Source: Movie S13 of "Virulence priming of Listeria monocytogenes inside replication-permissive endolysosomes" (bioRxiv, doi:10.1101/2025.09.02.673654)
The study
The authors infect human epithelial cell lines with the bacterium Listeria monocytogenes and study how long bacteria stay in membrane-bound vacuoles inside the cell, what controls their exit into the cytosol, and how they behave afterwards.

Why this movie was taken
It covers the early period after infection, to follow bacteria that start in the vacuole in which they entered; a companion movie covers a later period. Living LoVo cells (human colon adenocarcinoma) were infected with Listeria making mCherry (orange), about 20 bacteria per cell. The host cells stably make EYFP-CBD500 (magenta), a cell-wall-binding protein that labels bacteria exposed to the host cytosol. SPY650-FastAct (cyan) labels actin. Single merged panel; each frame is a maximum projection of a spinning disk confocal stack (0.5 µm steps), about 2.5 min apart. The printed clock gives time after infection, from 00h31m to 02h35m. Scale bar 10 µm.

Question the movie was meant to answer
For individual bacteria, whether and when do the EYFP-CBD500 and actin signals appear around them, and how do the two times compare?

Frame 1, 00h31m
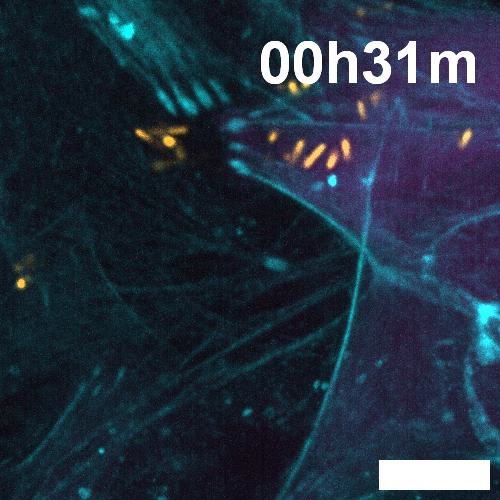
Listeria normally induces epithelial cells to engulf it by engaging E-cadherin and Met, and so starts inside a tight membrane vacuole. Known work shows that the pore-forming toxin listeriolysin O, helped by phospholipases, breaches this membrane. Surface ActA then recruits Arp2/3 to build an actin cloud and later a propulsive tail. Here the host's soluble EYFP-CBD500 can bind the bacterial wall only where cytosol reaches it, so it reports loss of the vacuolar barrier, while FastAct reports host actin assembly. The movie asks whether and in what order the two arrive on each bacterium.

At 31 min no bacterium shows either signal. Several mCherry-positive rods lie over the tapered edge of a reporter-expressing cell, yet EYFP-CBD500 stays diffuse in its cytoplasm and no rod has a reporter rim or an actin shell. Intact vacuoles would explain this, but so would rods outside the cell, which a projection cannot tell apart. The cells to the left show little diffuse reporter.

The host cells look spread and adherent, with stress fibres ending in thick, probably focal-adhesion-anchored tips and actin cables along cell borders. The compact actin spot beside the rods touches none of them, so it is probably host actin unrelated to escape.

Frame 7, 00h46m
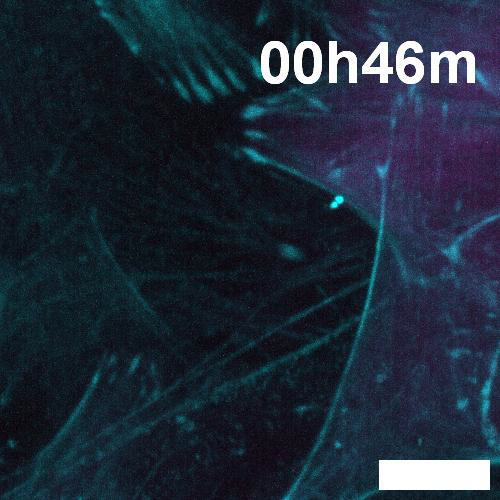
The mCherry-positive Listeria seen so far are mostly not inside the host cells. They turned up in different places every 2–3 min, often tens of micrometres away and on either side of cell borders, and none remains in view at 46 min. Vacuoles rarely carry cargo that freely, so these were probably unattached bacteria in the medium above the cells. One tumbling rod caught in successive focal planes could even look like a cluster. Their lack of EYFP-CBD500 and actin therefore says nothing about vacuole escape.

EYFP-CBD500 stays diffuse, so neither event can yet be timed on any bacterium. The host cytoskeleton is changing: the actin cable between the two reporter-expressing cells thins and breaks up, probably as the border remodels, while the stress fibres persist. The compact actin spot moves about 2 µm to the cell edge, where it now looks double; without mCherry or a reporter rim, it cannot be called a bacterium.

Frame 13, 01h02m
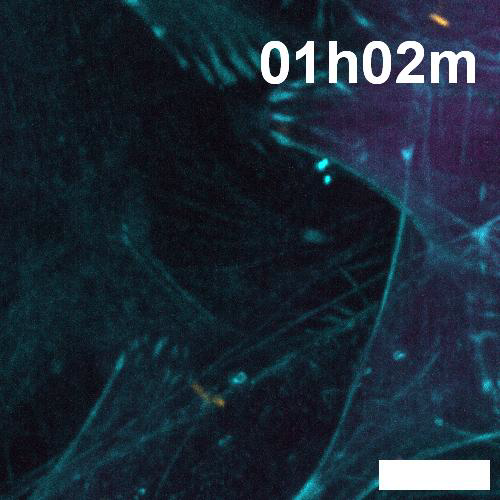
Vacuole escape still has no visible starting point: most mCherry-positive Listeria again behave as unattached bacteria outside the cells. Groups of rods appear across several cells at 51 min, yet by 54 min only a few scattered bacteria remain, much too fast for host uptake and escape. At 59 and 62 min, bacteria lie within about 2 µm of each other over the low-reporter cell, close to a stress fibre. One could be settling there, but the crossed, blurred shape at 62 min suggests it still moves during the stack. EYFP-CBD500 stays diffuse and actin encloses no rod.

Small hollow actin rings come and go in several host cells, including one beside that bacterium. They contain no mCherry, so they are probably actin-coated endocytic or macropinocytic vesicles. The compact actin spot crosses the reporter cell's edge and back out, then separates into two bodies. Lacking mCherry, it is probably host material, perhaps debris lying on the cells. The stress fibres and their anchored tips persist, so the cells remain well attached.

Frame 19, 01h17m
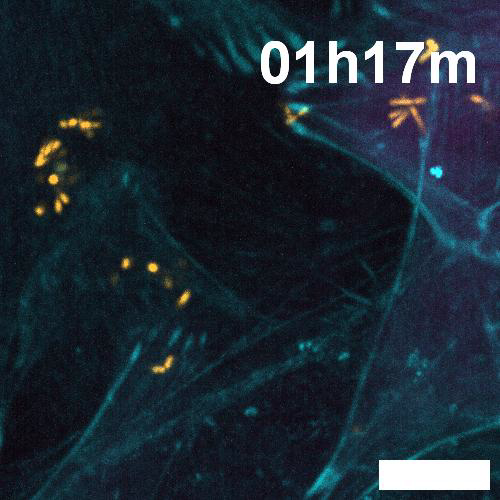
The first mCherry-positive Listeria that may be engaging a host cell is at the tapered tip of the reporter cell. From 67 to 77 min it is seen there in every frame, keeping pace as the tip shifts by about 1 µm, so probable adhesion or early uptake has begun. Actin beside it is bright, but focal-adhesion-linked fibre ends already lay there, so local recruitment is unproven. It carries no EYFP-CBD500 rim, consistent with an intact vacuole or with sitting outside the cell.

Elsewhere, bacteria still relocate between frames, and the fans of rods fit tumbling in successive focal planes. The bacterium that I thought might settle at 62 min did not stay.

The low-reporter cell on the left pushes its apex outward by about 5 µm, with a small actin spot, perhaps a new adhesion, at the tip. Actin rings keep recurring. The compact actin spot travels about 10 µm across the reporter cell's edge, supporting loose material on the cells rather than an escaped bacterium.

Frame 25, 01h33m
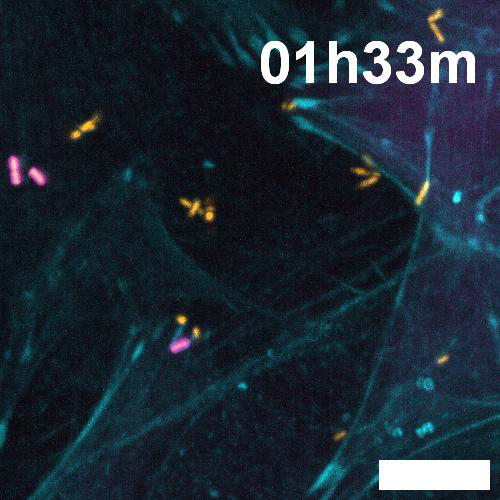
The first timed breaches of the vacuolar barrier have occurred, and EYFP-CBD500 arrives before any actin. Two neighbouring Listeria left of the low-reporter cell's apex have only mCherry at 82 and 85 min, staying in nearly the same place while reorienting. At 87 min the reporter coats one rod and part of the other; by 90 min it covers both. Probably cytosolic reporter entered through a local membrane opening and then spread along the wall. Another rod, near the focal-adhesion-linked fibres, lingers from about 80 min, gains reporter at 87 min and is fully coated by 90 min.

None has an actin shell at 93 min, so about 5 min of cytosolic exposure is not yet enough, probably because ActA-driven nucleation lags. A fourth rod, already coated at 82 min, is lost after 85 min.

The rims are strong although these cells show little diffuse reporter, so escape can be seen here too. The bacterium at the tapered tip remains unlabelled, and other unlabelled rods still relocate or tumble.

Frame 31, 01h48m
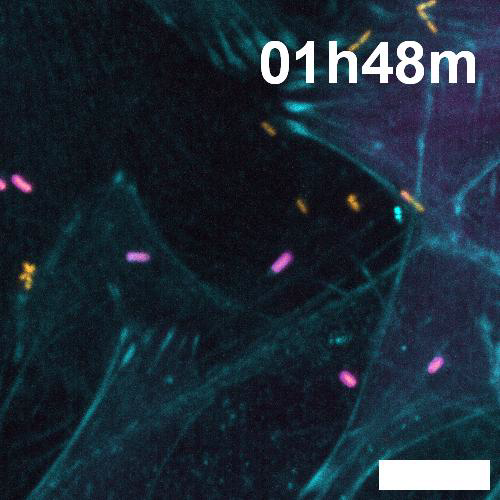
Vacuole escape continues asynchronously, and again EYFP-CBD500 comes first. Two mCherry-only Listeria on either side of the lower border cable, one in the lower-right reporter cell and one just across in the lower cell, stay nearly in place. The reporter coats the lower cell's rod at 95–98 min and the other at 100 min, as expected if each vacuole ruptures independently. At 108 min neither has an actin shell; nor does the visible rod of the first-coated pair, about 20 min after exposure. The actin delay is therefore longer than I could see before, perhaps because surface ActA must first build up.

The coated rod near the focal-adhesion-linked fibres hardly moves until 103 min, then advances about 3 µm and is gone from that place at 108 min. Two coated rods then appear, each about 9 µm away, so either could be it. Both already carry a faint FastAct signal, two to three times that on most other coated rods, which fits the start of actin assembly. No tail is visible, so propulsion is unproven.

A lingering rod at the cell junction may be gaining reporter at one end. Other persistent rods remain unlabelled, consistent with intact vacuoles; the tapered-tip bacterium, also unlabelled, has slid off the tip.

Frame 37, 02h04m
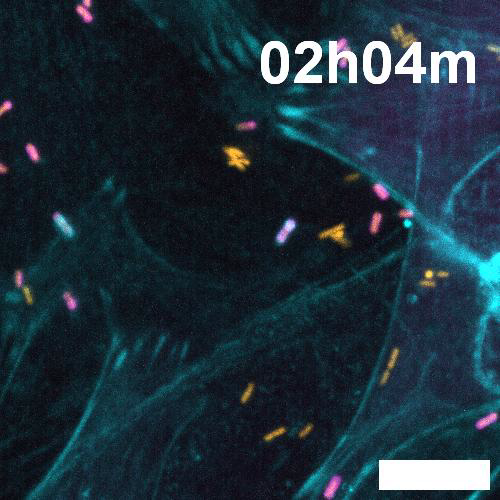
Actin now assembles on bacteria already exposed to cytosol, giving the movie's clearest order: EYFP-CBD500 first, actin later. Both coated Listeria over and beside the low-reporter cell, faintly FastAct-positive at 108 min, have clear shells by 111 min and brighten further. If one is the rod exposed at 87 min, the lag is about 21–24 min. At the left margin, a rod that is probably one of the first-coated pair gains FastAct by 113–116 min, about 26 min after exposure. The lower cell's rod, exposed at 95 min, still lacks a shell at 121 min, so the lag varies, consistent with ActA needing to build up. Neither shelled rod forms a comet tail: one drifts about 0.5 µm/min and the other nearly stalls after 111 min.

New breaches start at one end. The junction bacterium becomes coated along its length by 113 min, then separates into two rods, probably sisters. The tapered-tip bacterium, followed since 67 min, is unlabelled at 121 min and half coated at 124 min, which supports prolonged vacuole residence; in this cell line about 12% of bacteria stay over an hour (PMC7580998). Unlabelled rods persist in the lower-right cell, while others relocate.

Host actin accumulates intensely at the reporter cells' border from 118 min, perhaps through local contraction.

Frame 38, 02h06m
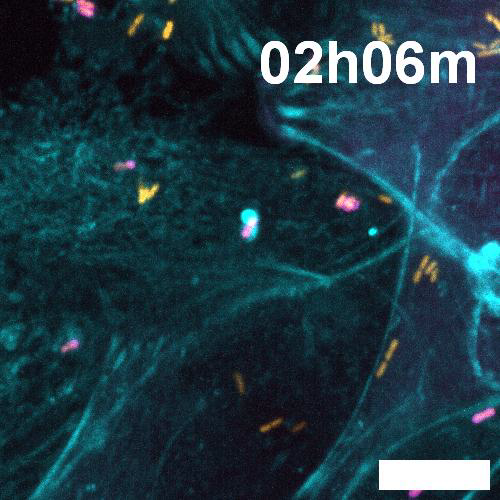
The dark, low-actin territory between the low-reporter cell and the reporter cells now looks like a thinly spread cell that is abruptly contracting or retracting. Its contents move together toward the left, about 3 µm near the cell junction and up to roughly 11 µm at the far side. A fine actin mesh fills it and extends over the low-reporter cell, and FastAct signal there more than doubles within 2.5 min; the upper margin pulls away to open a bare gap, and it stays tethered at the junction. Actomyosin contraction or lost adhesion is likely. A toxin related to listeriolysin O makes cultured cells contract soon after it perforates them (PMC6669444), but nothing here reports membrane damage. Bacteria in the lower-right cells barely move, arguing against stage drift. A focus change could add to the mesh.

The half-coated bacterium is probably the one carried about 11 µm, so it likely lay in this cell rather than in the reporter cell's tip.

The central coated rod keeps its actin shell, and a dense, round actin body now lies against it. This could be polarised assembly, but loose actin-rich material like the compact spot would look the same, and the rod's displacement follows the cell, so propulsion is unproven. The other shelled rod is no longer seen.

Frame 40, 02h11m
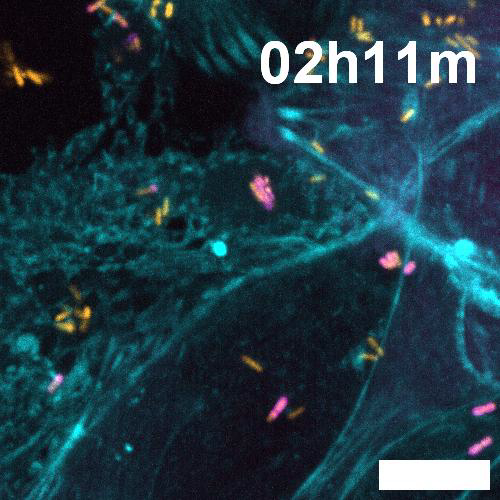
More vacuoles have opened, and their time course is clear. In the lower part of the field, a nearly stationary, mCherry-only Listeria gains EYFP-CBD500 at one pole by 129 min and along most of its length by 131 min. Its neighbour, about 2 µm away, stays unlabelled, so rupture is probably local to each vacuole. No actin has joined it yet. The carried half-coated bacterium remains labelled mainly at one end about 7 min on, perhaps because membrane still sheathes the rest.

Just below the junction, a group of about four rods, all mCherry-only at 126 min, is exposed in sequence: one is coated at 129 min and nearly all are coated by 131 min. Such close timing fits a shared vacuole or neighbours rupturing almost together. The group shifts about 1.7 µm leftward per frame, as the actin hub on the reporter cells' border does, so contraction carries it. The central shelled rod can no longer be followed; the dense, round actin body is now seen without a coated rod, so it was probably separate material.

The contracting cell's mesh coarsens, and strands, probably retraction fibres, span its widening upper gap. The reporter cell's tapered tip pushes a thin, actin-poor lobe, possibly a bleb, into the vacated space.

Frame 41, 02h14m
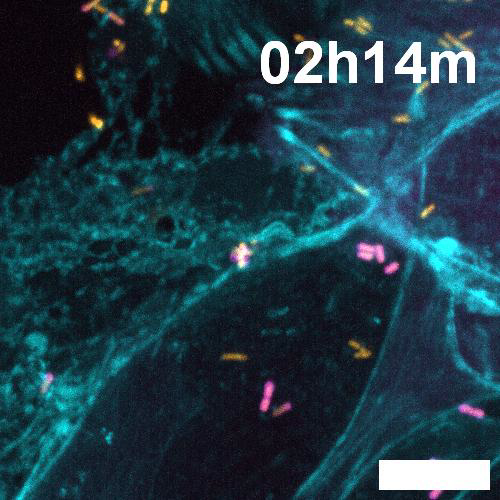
A second vacuole is probably opening in the lower cell: the neighbour of the newly exposed Listeria, mCherry-only at 131 min, now has a faint EYFP-CBD500 tint, while the first rod is coated along its whole length. A lag of about 2–5 min still fits separate ruptures. Neither has an actin shell. Below the junction, the coated clump resolves into closely packed rods, also without shells.

Over the contracting cell, a compact coated group appears about 6 µm from where one lay at 131 min. It lies on actin-rich cortex, but the FastAct signal on it is no stronger than beside it, so actin recruitment is not shown. Its fan-like shape and its jumps resemble those of the loose unlabelled rods, so it may be one coated bacterium tumbling, in the cell or, if the cell is damaged, outside it. Without a comet tail, the displacement does not show propulsion.

The junction and nearby bacteria shift leftward by about 1–2 µm while the focal-adhesion-linked tips stay put, suggesting that contraction pulls on neighbouring cells. The thin lobe has shrunk, supporting a bleb.

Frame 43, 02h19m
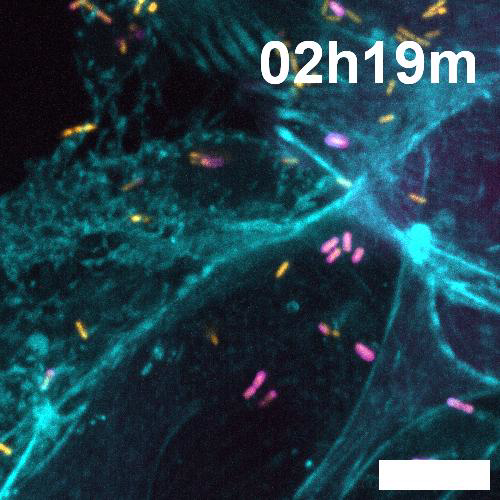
Vacuole escape is now coming in a burst, with several EYFP-CBD500 coats appearing in 5 min. In the lower cell, the faintly tinted neighbour becomes well coated by 139 min, confirming the second breach. Two nearby Listeria, mCherry-only at 136 min, are probably the rods seen at 139 min with one fully coated and the other labelled at one pole. A coated rod also replaces an unlabelled one in the reporter cell's tapered region. Reporter spread can therefore probably finish within about 3 min. The carried bacterium behaves differently: its coat never extends, and by 136–139 min the polar label has faded to less than half although mCherry remains, so bound reporter is probably being lost there.

These new coats have no clear actin shell, so actin still lags. A rod near the lower-right edge, already coated when it came into view at about 116 min, now gains FastAct at one pole from 136 min, at least 20 min after exposure. The compact coated group jumps about 7 µm twice without a comet tail or FastAct of its own, so passive drift fits better than propulsion.

Border actin condenses into a dense hub and moves about 2.5 µm leftward with the junction, while the coated clump nearby loosens, consistent with continuing contraction.

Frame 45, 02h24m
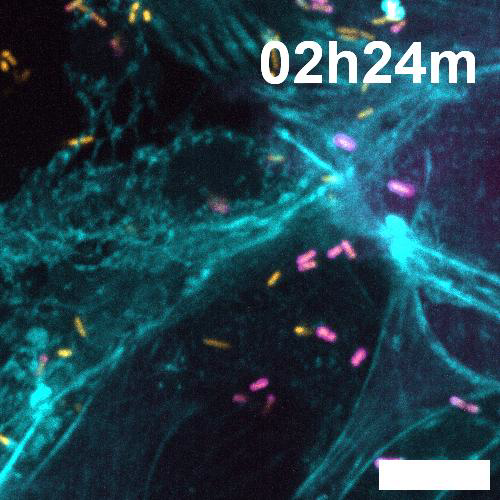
Vacuole escape now reaches the strongly expressing reporter cell on the right. A Listeria rod that stays in place with only mCherry through 142 min carries a bright EYFP-CBD500 coat along its whole length at 144 min, so here exposure and labelling finish within about 2.5 min. Abundant reporter probably speeds the coating, though the membrane may also have opened widely. In the lower cell, the rod labelled at one pole at 139 min is probably the one now fully coated.

An elongated coated bacterium there appears to have separated into two short rods by 142 min, probably completing a division. The loose coated clump and other newly coated rods still lack actin shells; the clump has been coated for about 13 min, within the roughly 25 min lag estimated earlier. The rod near the lower-right edge keeps its FastAct spot at one pole.

The junction, dense actin hub and clump shift leftward together by about 1.4 µm or more, and the upper border cable frays into strands, so contraction still carries bacteria passively. Unlabelled rods persist, including one at the junction.

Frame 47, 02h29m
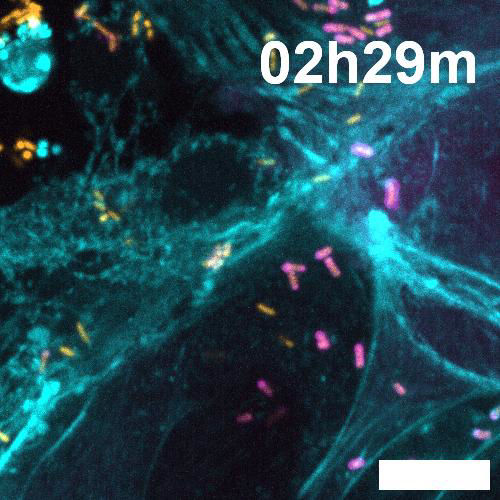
Vacuole escape spreads through a group of Listeria at the top, in the actin-fibre-rich cell. A few rods at its margin are already coated at 144 min while most still carry only mCherry; several more have EYFP-CBD500 coats by 147 min, and most are coated by 149 min with an unlabelled rod still among them. Close neighbours thus still lose vacuolar integrity at different times, although mobile bacteria entering this group cannot be excluded.

The clump below the junction is now two coated pairs that pivot but stay actin-free about 18 min after coating, so the cytosol probably lets them turn before ActA assembles a shell. Actin does cover another coated rod: one that enters at the far right edge at 147 min carries clear FastAct along its visible length at 149 min. Over the contracting cell, the compact coated group looks whitish at both 147 and 149 min, but its FastAct only matches the actin-rich cortex around it, so simple overlap explains it. No comet tail forms.

The dense actin hub moves another 1.9 µm leftward, so contraction continues. The rounded, FastAct-bright body appearing at upper left is probably a detached dying cell or fragment drifting past.

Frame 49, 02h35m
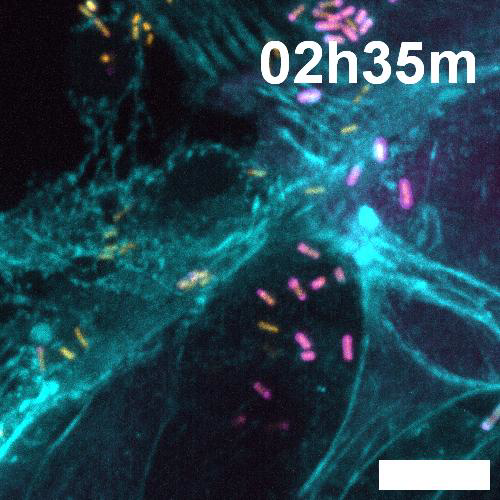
Listeria freed into the cytosol now disperse, most of them before actin grips them. The two coated pairs below the junction have come apart by 155 min, leaving single rods there, together with a coated rod that arrived at 152 min. They carry no clear actin shell about 24 min after coating, close to the earlier 25 min lag, so that lag probably varies. Another coated rod nearby sweeps through a curve at 152 min and is back beside its neighbour at 155 min. Such movement without a comet tail suggests passive motion in fluid cytosol.

Above the junction, a rod unlabelled through 152 min is probably the one fully coated at 155 min. A coated rod to the right of the junction has a whitish core, but by 155 min its FastAct is no stronger than the cortex around it, so recruitment is not shown. At the far right edge a coated rod does carry strong FastAct, brighter toward one end, through 155 min. The compact group still jumps 3–6 µm without a tail.

Unlabelled rods persist, and the hub shifts another 1–1.5 µm leftward. Overall, wherever timing is traceable, EYFP-CBD500 precedes actin, and many exposed bacteria acquire no clear shell before the movie ends.

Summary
Listeria enters epithelial cells in a vacuole, breaches it with listeriolysin O and phospholipases, then uses ActA to assemble host actin (known from other work). EYFP-CBD500 coats the wall once cytosol reaches it. Until about 01h17m most mCherry-positive bacteria relocated between frames, probably outside the cells, and none was coated. The first traceable exposures came at 01h27m–01h30m (one rod was already coated at 01h22m), others at 01h35m–01h40m, and many from 02h09m to 02h35m. Coating often began at one pole and usually spread within 2–5 min, and neighbours frequently differed in timing, as expected if vacuoles rupture separately. Actin clearly wrapped two coated rods by 01h51m, a third probably by 01h56m, and one or two rods near the right edge from 02h16m–02h29m. Most later coated rods stayed without a clear shell, and no comet tail formed. From 02h06m a thinly spread cell contracted, its FastAct signal more than doubling in one frame; border actin condensed into a hub that moved about 11 µm by 02h35m, and bacteria were carried along. Unlabelled bacteria remained at 02h35m; some may still be in vacuoles.

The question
The movie answers this partly. It times EYFP-CBD500 well for several bacteria: 01h27m–01h30m for the first pair and the rod near the fibres, 01h35m–01h40m on either side of the lower border cable, 02h09m–02h11m for the group below the junction, 02h09m–02h19m in the lower cell, and 02h22m–02h24m on the right. Some bacteria never gain it. Actin follows later and less often. One of the first pair probably gains FastAct at 01h53m–01h56m, about 26 min after exposure; a shell at 01h48m–01h51m gives 21–24 min if that rod is the fibre rod. A lower-right rod, coated by 01h56m, gains polar actin from 02h16m. The rod exposed at 01h35m has none 26 min later, and the group below the junction lacks clear shells about 24 min after coating. Wherever order is traceable, the reporter precedes actin. Cortical actin could hide thin shells, identities are sometimes inferred, and recording ends too early for late exposures.

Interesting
1. Exposure may be incomplete, or reversible. One bacterium, half coated at 02h04m, never became fully coated, and its polar label faded from 02h14m while mCherry persisted; others were coated fully within minutes. Membrane may still sheathe it, or bound reporter may be lost from a damaged host cell. I am moderately confident in the fading, less in the identity, which was inferred through cell movement. Imaging a vacuole-membrane marker or galectin-3 with EYFP-CBD500, then correlative electron microscopy, would test it.

2. Grouped rods may share roomy vacuoles. About four rods below the junction were unlabelled at 02h06m; one was coated at 02h09m and nearly all by 02h11m. Sister bacteria in one vacuole, or neighbours rupturing nearly together, would fit; the staggered first coat favours more than one compartment, but confidence is low because the rods moved. Faster imaging with labelled vacuole membranes would distinguish these.

3. The host sheet contracts during escape. Its timing could reflect calcium entry through listeriolysin pores: perfringolysin O, a related toxin, triggers contraction and calcium- and myosin-dependent actin remodelling in cultured cells (PMC6669444). Wounding, light stress or ordinary remodelling are alternatives. The movement is well supported and its cause is not. Uninfected and toxin-deficient controls, calcium imaging and myosin inhibition would help.

